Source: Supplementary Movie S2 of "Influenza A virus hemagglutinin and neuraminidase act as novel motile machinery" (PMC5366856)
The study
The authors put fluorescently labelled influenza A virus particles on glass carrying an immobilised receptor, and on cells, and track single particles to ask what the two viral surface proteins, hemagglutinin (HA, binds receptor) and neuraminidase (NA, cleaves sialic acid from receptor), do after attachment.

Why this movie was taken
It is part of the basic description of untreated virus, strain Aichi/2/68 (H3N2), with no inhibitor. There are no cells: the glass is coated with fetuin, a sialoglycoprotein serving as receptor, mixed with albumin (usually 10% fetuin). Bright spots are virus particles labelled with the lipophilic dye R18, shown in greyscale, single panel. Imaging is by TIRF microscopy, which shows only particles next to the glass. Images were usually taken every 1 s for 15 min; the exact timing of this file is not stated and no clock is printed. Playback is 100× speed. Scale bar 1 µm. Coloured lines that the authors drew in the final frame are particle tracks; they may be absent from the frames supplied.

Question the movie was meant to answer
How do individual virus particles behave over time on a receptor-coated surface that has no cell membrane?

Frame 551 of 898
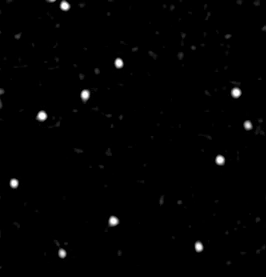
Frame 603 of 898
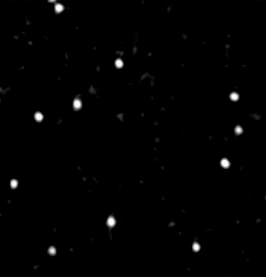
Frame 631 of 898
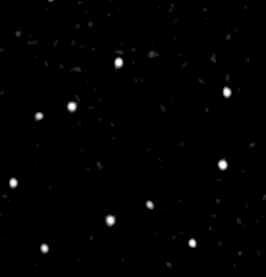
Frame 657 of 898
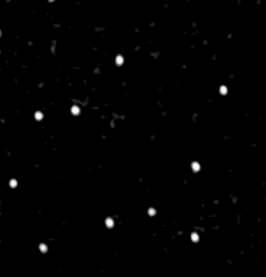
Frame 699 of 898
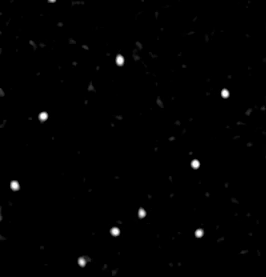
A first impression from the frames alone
Long-travelling virion disappears just after it backs toward its own earlier path. Seen: after advancing for hundreds of frames the virion stalls around 641–671. It slips about 0.35 µm back along its line of advance by 678, within roughly 0.3 µm of sites it occupied around 603–615, and is absent by 685. Inference: if NA had removed sialic acid along that path, stepping back onto it would leave HA few partners and favour release. This is a more specific prediction of a cleavage ratchet than persistence alone. It is a single event, and chance bond loss looks the same.

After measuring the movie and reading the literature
Flu particle leaps forward, then leaves the glass
A flu particle said to vanish after stepping back onto its own trail had in fact made a 0.6 µm jump onto ground it had not been seen on, and it disappeared 2–4 frames later, so this one event gives no sign that cleared receptors made it let go.

The decisive test of the mechanism, a map of remaining sialic acid, cannot be run on this movie. What can be tested is position, and there the one nominated event (1 of 1) fails: the disappearance is real, but the virion was not on its old path.

I tracked every spot at two-frame resolution, at 23 px per µm. The virion travels 3.65 µm net between frames 163 and 677 and stalls around 641–661. Between 661 and 673 it slides 0.33 µm, almost all sideways; it retreats only 0.07 µm along its line of advance, and at 673 lies 0.27 µm from its frame-609 site. This is probably what the stills suggested. Between 673 and 675 it leaps 0.59 µm forward. It then drifts 0.15 µm back toward the stall site, which goes against a purely forward reading, but at 677, its last sighting, it is still 0.53 µm from anything occupied 30 or more frames earlier and 0.36 µm from the stall site itself. By 679 the local maximum has fallen from 255 to 28, with no drift during the leap. Earlier, it came within 0.2 µm of its own path in three episodes and survived all three.

Across movies, clean losses on re-entered ground were 0 of 4 in S2, 1 of 8 in wild-type S4 and 0 of 4 in the R278K mutant; pooled wild type gave p = 0.11–0.32. An earlier significant result came from wrong scales and broken links. Power is low: a population effect is untested, not excluded. Immobilised controls lost 0 of 10 (S3) and 1 of 13 (S6) particles, but cannot test re-entry because they do not travel.

The event fits the source paper's description of gliding, jumps over 0.2 µm per second from a loosely bound state. That few bonds at landing caused the loss is inference. I do not claim that glides predict loss: 16 of 18 large S2 steps were survived, and the within-track comparison was not significant (3 observed, 1.5 expected, p = 0.13), although pooled windows were (p = 0.002). A hop out of the crop remains possible.

The idea itself is in print. The same group proposed that path degradation prevents backward motion; cleaved sialic acid trails have been mapped; NA-driven rolling ends in dissociation as receptors fall; and low receptor density raises dissociation. None of the passages I read measured release on re-entry, but this event is not an example of it.

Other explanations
1. Release caused by re-entry onto a cleared path (about 3%). For: at 665–673 it is within 0.3 µm of old sites, and it drifted back 0.15 µm after the jump; pooled wild-type odds ratios are above 1 (2.8–9.1). Against: last seen 0.53 µm from older sites; the target's own earlier close re-entries (3 episodes within 0.2 µm, at 307, 365, 419–429) were all survived; pooled p = 0.11–0.32, resting on one S4 loss.
2. The 675–677 spot is a new arrival and the old particle left after 673 (about 2%). For: a 2-frame gap cannot prove identity. Against: spot area 64 and 56 px against a track mean of 65.2 ± 5.3 (peaks are saturated, so weak); rough chance of a landing within 0.6 µm in one gap is 3e-4, and a simultaneous departure is needed. Even then the nearest old site is 0.27 µm away, over two virion diameters (~0.1 µm, established knowledge).
3. A longer hop out of this crop or beyond the TIRF layer, not final release (about 20%). In S2 a dim spot vanished after 615 as a similarly dim one appeared about 4 µm away at 617. No obvious new landing followed 677.
4. Bleaching, focus or bad frame (<5%). Against: abrupt loss while the other spots persist.

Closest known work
Nearest: PMC5752937 (opened, passages): same lab; proposes that NA degrades receptors along the travelled path, preventing backward motion (a "memory"), but describes IAV movement as random and influenza C as directional. Addresses not returning, not release on return.
PMC5366856 (source, opened): same movie; gliding and loose binding.
PMC6516830 (opened, passages): maps cleaved sialic acid trails of filamentous IAV with ECL lectin and marks tracks whose virus dissociated; no re-entry release rate in passages read.
PMC6107293 (opened, passages): NA-driven rolling, dissociation when surface receptor density falls; ensemble interferometry.
PMC10214370 (opened, passages): IAV on receptor gradients; low density gives high mobility and high dissociation; imposed density, not self-made path.
PMC10891099 (search abstract only): burnt-bridge artificial motor.
Left as new: nothing from this event; release rate on self-cleared versus fresh ground was not found measured, and is not measured adequately here.

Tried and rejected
A first pooled re-entry test gave p = 0.037 and S4 alone p = 0.009; it used wrong S4/S5 scales (28 and 30 instead of 22 and 23 px/µm) and counted broken links as losses. After correcting scale, stitching tracks and dropping losses at the edge or within 0.8 µm of a neighbour, none of six settings was significant. One of the four S2 losses (frame 625) sits 7 px from the top edge and may be an exit; another (615) may be a hop.
Glide-before-loss: p = 0.002 in pooled windows, not within tracks (p = 0.13 or 0.44), and 16 of 18 S2 glides survived.
Positive control: the re-entry detector does find cases (52–150 S2 samples; 3 episodes in the target within 0.2 µm), but with a 0.5 µm excursion required it finds none in the target.
Tests that cannot be run here: lectin map of sialic acid; zanamivir or R103K comparison of re-entry (particles do not move); odd-numbered frames. Drift, bad frame and gradual dimming were rejected. S1 tracking mainly broke up the drawn line and was not used.

